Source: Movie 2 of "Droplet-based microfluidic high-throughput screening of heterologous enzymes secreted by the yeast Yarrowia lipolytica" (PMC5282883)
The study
The authors engineer Y. lipolytica strains to express fungal hydrolytic enzymes and build a microfluidic platform that puts yeast into water-in-oil droplets, grows them there, adds a fluorogenic substrate, and measures and sorts droplets by enzyme activity.

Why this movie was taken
It documents the encapsulation step, before growth in droplets. A yeast suspension in growth medium with 0.1% Tween 20, diluted to a chosen cell density, is flow-focused by two streams of fluorinated oil containing surfactant to make 20 pl droplets. The movie shows the dropmaker during droplet collection; droplets then leave for an off-chip glass vial. Single panel, greyscale, apparently transmitted light; no fluorescent marker is shown. The strain filmed is not stated. Frame interval is not given, and about half of the 569 frames are repeats; the methods give 2000–3000 droplets per second. No scale bar; the device's channels are described as 20 µm wide, without specifying this region.

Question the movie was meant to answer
What do the collected droplets look like, and what do they contain?

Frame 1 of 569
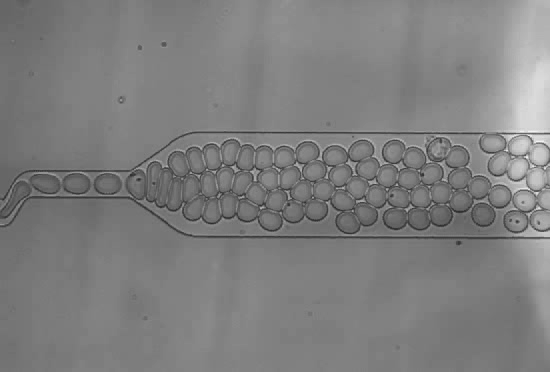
Individual yeast cells are being isolated in aqueous compartments, so that each founder can later grow into a clone whose secreted enzyme stays with the cells that made it. That link between genotype and activity is what the later substrate addition and sorting depend on; here there is only encapsulation, with no growth or enzyme assay. Each 20 pl droplet carries growth medium and whatever cells were in that volume when the oil pinched it off, upstream of this view. Droplets arrive in single file, then slow and pack together in the wider channel. They press against and deform one another without visibly merging, as expected if surfactant coats their interfaces.

Most droplets are empty. A minority hold one small dark body, and two hold a pair: one far downstream and one just leaving the inlet. If a droplet is about 34 µm across, as 20 pl implies for a sphere, these bodies are a few micrometres wide, which fits yeast-form Y. lipolytica, whose ovoid cells are about 4.4 µm [PMC11197222]. This sparse loading is what random, Poisson-like partitioning of a dilute suspension gives: many empty droplets are the price of few shared ones. Each pair could be independent cells or recently divided sisters. The granular body at the upper wall is probably lodged debris or a cell clump, and similar specks outside the channel show that not every dot is a cell.

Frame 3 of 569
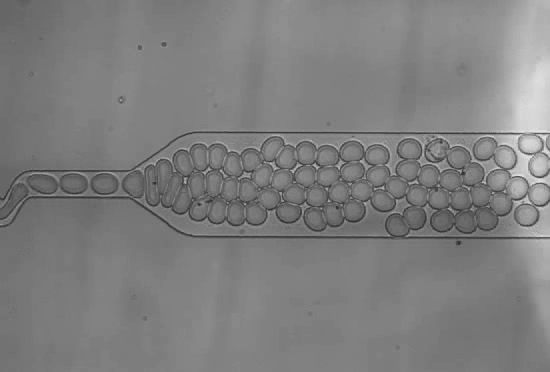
The compartments stay separate as they are carried downstream, so each cell travels with its own 20 pl of medium. Three cell-bearing droplets can be followed in the packed stream: each advances by nearly two droplet diameters, keeps its single dark body, and shows no fusion with the neighbours pressing on it. In two of them the body has changed position within the droplet. The cells are therefore probably loose in the medium, moved by circulation that wall and neighbour drag sets up inside the drop, though rotation of the whole droplet would look similar.

The downstream droplet with two bodies has left the view, but the pair that was leaving the inlet has come through the squeeze of the funnel into the lower row, still in one droplet and now a compact body beside an elongated one. The compartments following it from the inlet appear mostly empty, still consistent with dilute random loading.

The granular clump stays at the upper wall while droplets slide past, which supports its being lodged there and not droplet cargo. A fine speck in the funnel also stays put, so it should not be counted as a cell.

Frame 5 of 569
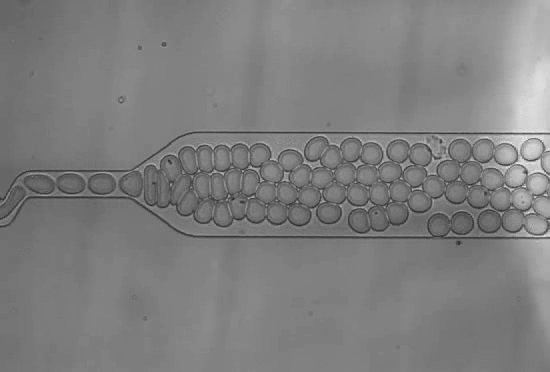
The yeast are still being partitioned sparsely and at random. Among mostly empty compartments, one droplet just delivered to the funnel carries an elongated dark body, which could be a budding cell, a short filament or two touching cells. Another, along the lower wall, appears to hold two bodies whose spacing changes as it advances, so these are probably separate cells that were caught together. Such a droplet would grow a mixed culture if its founders differ genetically.

Farther along, two loaded droplets keep their body while it travels from the upstream side over the top toward the downstream side. This fits a cell carried by swirling medium, but whole-droplet rotation remains possible. Neighbours still show no fusion.

The granular patch at the upper wall now lies exposed in a gap between droplets, confirming that it is not cargo. A faint dot near the outlet stays put while successive droplets cross it, so the two dots seen there should not be counted as a cell pair.

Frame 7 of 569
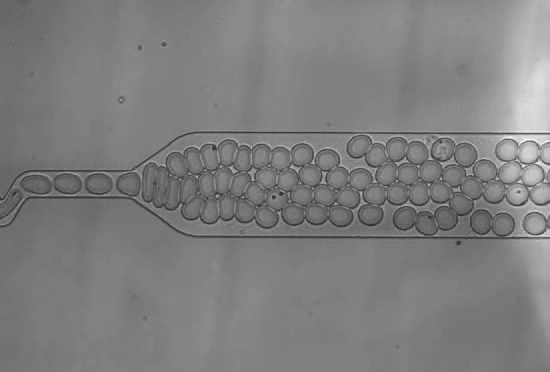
The two-cell droplet is now a clear case of co-encapsulation: its bodies lie well apart side by side after passing through a stacked arrangement, so they move relative to one another inside the same medium. That supports two separate cells rather than one budding yeast, though whether they are recently separated sisters or unrelated cells cannot be told. The droplet itself has been squeezed inward from the lower row as the stream rearranges, without merging with its neighbours.

The droplet that carried an elongated body into the funnel now shows one compact dark body. At this speed the cell has not changed shape; more likely it has tumbled and is seen nearly end-on, or two touching cells overlap.

A cell near the outlet has shifted from its droplet's leading side toward the middle, again as internal circulation or droplet rotation would produce. The droplet over the fixed granular patch only appears textured, and should not be scored as loaded.

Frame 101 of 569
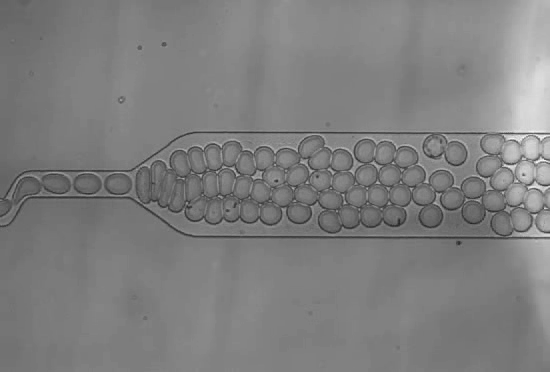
The dropmaker is still producing uniform, mostly empty compartments with no visible fusion. Shared droplets recur: around frame 19, two neighbouring regions near the outlet each carried a droplet with two bodies that moved relative to one another, and now, along the lower side of the funnel exit, one droplet holds two or more dark bodies and a near neighbour appears to hold two, while others farther along carry one. The cells cannot have multiplied here. At 2000–3000 droplets per second, about 80 droplets in view represent only tens of milliseconds, whereas yeast doubling takes hours. The cells in each shared droplet therefore entered together. The funnel-exit droplet showed only one body moments before, so the dark rim can hide a cell and such sharing is easily undercounted. Random loading makes shared droplets uncommon, so some cells may have been clumped or incompletely separated after budding, although chance or debris remains possible. Their progeny might share one genotype, but that cannot be assumed.

In another lower-row droplet, a rod-like body repeatedly changes between lengthwise, crosswise and compact views. This supports the earlier tumbling interpretation and suggests a budding pair or short filament, too fast for a change in cell shape.

The granular patch persists at the upper wall, mottling successive droplets without becoming their cargo.

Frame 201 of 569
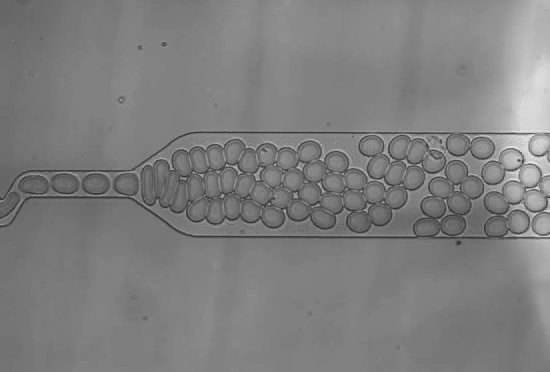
The yeast supply to the dropmaker is still dilute, but it has not been even. Midway since the last view, around frame 145, about ten compartments at once carried dark bodies; now about three do, against about six then, and no droplet is obviously crowded. With so few occupied droplets per view, random sampling alone could produce such swings, so they are weak evidence for a changing cell density or for cells settling upstream. Stirring of the suspension during encapsulation is reported for this platform, to prevent settling [PMC11197222].

One cell-bearing droplet passes below the fixed granular patch carrying an elongated body, then shows a compact dot nearer its leading side by the time it approaches the outlet, another probable case of tumbling in the medium. The crescent in the droplet beside the patch recurs in successive droplets at that spot, so it is probably overlap with the patch and not a cell.

Downstream, wider oil gaps let droplets relax to near-round, with no visible fusion, so each compartment still appears to keep its own contents.

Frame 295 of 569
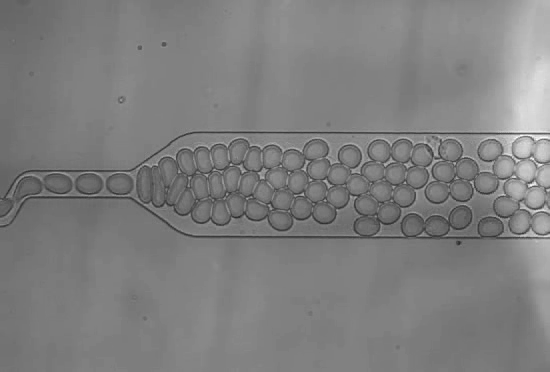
Dilute loading of the yeast continues, and this view has caught a nearly cell-free stretch: no droplet in the wide channel shows an unambiguous dark body. It is not quite empty, because a droplet in the upper row showed a compact body just before and then carried it to its edge, so that cell is probably hidden now by the dark rims between neighbours. Nor has the supply run out: moments earlier three loaded compartments were near the outlet. One of them, along the lower wall, carried two bodies, one elongated and one compact, that drew apart as it advanced. Another droplet, around frame 253, held two bodies that likewise shifted relative to each other. These shared droplets keep open the suggestion that some cells arrive as clumps or incompletely separated buds. Clumping would also add to unevenness, since cells that share a droplet leave others empty, but chance alone could give this lull.

A dark crescent again marks the droplet beside the upper-wall patch and recurs at that spot as droplets change, so it is overlap and not cargo. Empty droplets remain similar in size and unmerged, so dropmaking continues independently of whether a cell is present.

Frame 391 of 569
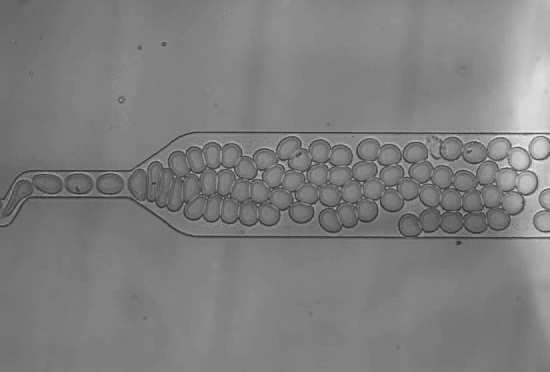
Yeast are again entering the compartments after the nearly cell-free stretch, so that lull was probably chance or patchy delivery, not exhaustion of the suspension. Three droplets clearly carry dark bodies: one in the inlet and two in the upper row. With roughly 75 droplets in view, occupancy remains low and similar to the second batch, though three is too few to reveal a trend.

Both upper-row droplets keep their cargo as neighbours squeeze past. One can be followed from the funnel, its elongated body changing position and angle. The other crosses the fixed granular patch and emerges with its short, dark body intact, so this is cargo, unlike the recurring crescents there. Such elongated bodies could be budding cells, touching pairs or short filaments, since Y. lipolytica is known to be dimorphic.

Dots in a squeezed funnel droplet and near the outlet recur in place as droplets change, so they are probably not cells. No droplets visibly fuse.

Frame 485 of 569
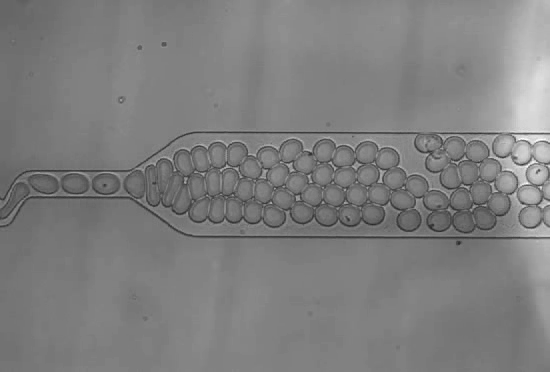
This view catches more yeast than the last one sampled. About seven or eight of roughly 80 compartments carry a likely cell or small cell group, against three before and almost none in the lull. Occupancy had varied on the way here, with views of about three and about six, so this looks more like the scatter expected from low-density random sampling than a switch to a denser suspension. Even so, about nine in ten droplets remain cell-free.

Around frame 433, one droplet held two bodies that drew apart and came together again, so they were separate cells sharing a compartment. Two adjacent lower-side droplets now each keep their own dark body while pressed together, as do two neighbours near the outlet, so surfactant-coated interfaces appear to keep founders separate. In one of the outlet pair, the body swings from the trailing side to the leading side and back, favouring a loose cell carried by circulating medium, or a rotating droplet. Its neighbour's two-part body turns but stays together, suggesting a budding cell or attached pair.

The outlet speck briefly lay exposed in oil at its usual spot, confirming that it is not cargo.

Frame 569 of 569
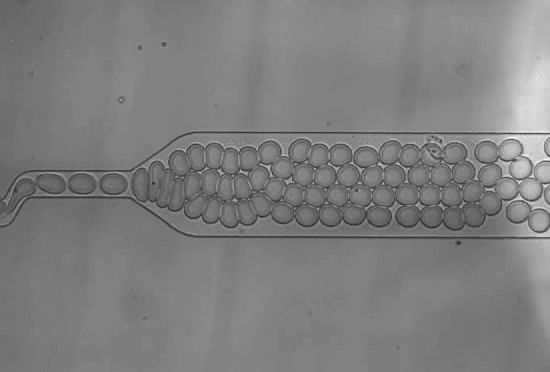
Yeast are still being delivered, although this last view is lightly loaded. Of about 80 compartments, only one clearly shows a dark body, and that body stayed in its middle-row droplet as it advanced. At least two more are probably occupied: one loaded droplet has reached the fixed granular patch, so its body cannot be told from the overlap, and in another, nearer the outlet, the body drifted from leading to trailing side and is now probably hidden at the dark rim. Since frame 485, views have mostly held three to five loaded droplets, so this is scatter and not a supply that has run thin. The funnel dot recurs in place and is not a cell.

Across the movie, a view of the wide channel held between one and about ten visibly loaded droplets, roughly four on average, with no steady trend and no more scatter than independent random loading would give. That is close to 6% occupancy, within the 0.03–0.1 cells per droplet reported as this platform's target [PMC11197222]. At that level independent loading would make about 3% of occupied droplets multiple. The separable pairs and groups look about twice as frequent, so clumping or incomplete bud separation may contribute, but the numbers are small. The collected droplets are therefore mostly empty, with a minority carrying yeast; viability, growth and secretion remain untested here.

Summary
Yeast suspended in medium are divided among surfactant-stabilised aqueous droplets. Each droplet can later hold a founder, its descendants and their secreted enzyme together, linking genotype to activity. Pinch-off lies upstream of this view, which shows newly made droplets arriving in single file, packing in the funnel and leaving for collection.

No clock or frame interval is given, so times are frame numbers. Droplets advanced steadily, by about nine-tenths of a droplet spacing every frame, with no stoppage or slowing (frames 1–569). About 3.5 droplets passed per frame, so at the stated 2000–3000 per second the whole movie covers roughly 2000 droplets in 0.7–1 s. Droplets stayed similar in size, with no fusion seen in the frames examined. Visible occupancy fluctuated without a trend: five or six loaded droplets at frame 1, about ten near 145, three at 201, almost none at 295, three at 391, seven or eight at 485, and one clear case at 569. Droplets with two or more bodies appeared around frames 1–7, 19, 101, 253, 289 and 433. Cells shifted and tumbled within droplets. One view spans only tens of milliseconds of output, so multiple cells entered together rather than growing there.

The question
The movie answers this partly. It clearly shows droplet appearance: uniform, smooth-edged compartments, deformed by crowding, rounder where spacing opens, and unmerged (frames 1, 201 and 569). It also shows that most look empty, while a minority, averaging about 6% and ranging from about one to about ten droplets per view, carry small dark bodies consistent with yeast. This lies within the 0.03–0.1 cells per droplet reported as the platform's target [PMC11197222], and the view-to-view scatter is no larger than independent random loading predicts. Most loaded droplets hold one body; some hold pairs or groups (frames 1, 5–7, 19, 101, 253, 289 and 433).

Exact occupancy is uncertain because fixed debris mimics cargo and dark rims hide cells for a frame or more (frames 100 and 295). Cell identity, viability, growth and enzyme secretion are not shown, nor are droplets after arrival in the vial. The paper's companion Movie 3, of droplets after overnight culture, shows larger dark growths in a minority of droplets, consistent with some founders growing.

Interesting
First, multiply loaded droplets may be more frequent than independent loading predicts: about eight of some 120 loaded droplets held separable bodies, against three or four expected. Cells may arrive clumped or as unseparated buds, so a droplet's founder number need not equal its genotype number. This yeast is known to aggregate, and others filtered out aggregates before encapsulation [PMC11197222]. Confidence is low, because the counts are small and hidden cells bias them. Count thousands of droplets against a Poisson model before and after gentle sonication, and mix two differently labelled strains to measure genuinely mixed droplets.

Second, some bodies look elongated or two-part and turn as a unit (frames 101 and 485). They could be budding cells or short filaments, which matters because morphology may affect biomass and secretion per founder. Confidence is low at this resolution. Stain cell walls and septa, then compare input culture with collected droplets.

Third, cells change position inside moving droplets, suggesting that flow stirs the contents. Once off-chip, cells might settle and experience less mixing. Movement is well supported. In droplets with two cells, the bodies move relative to one another (frames 5–7 and 433), which rigid droplet rotation alone would not readily explain, so internal circulation probably contributes. Track tracer beads alongside cells at high speed, then in stationary droplets.

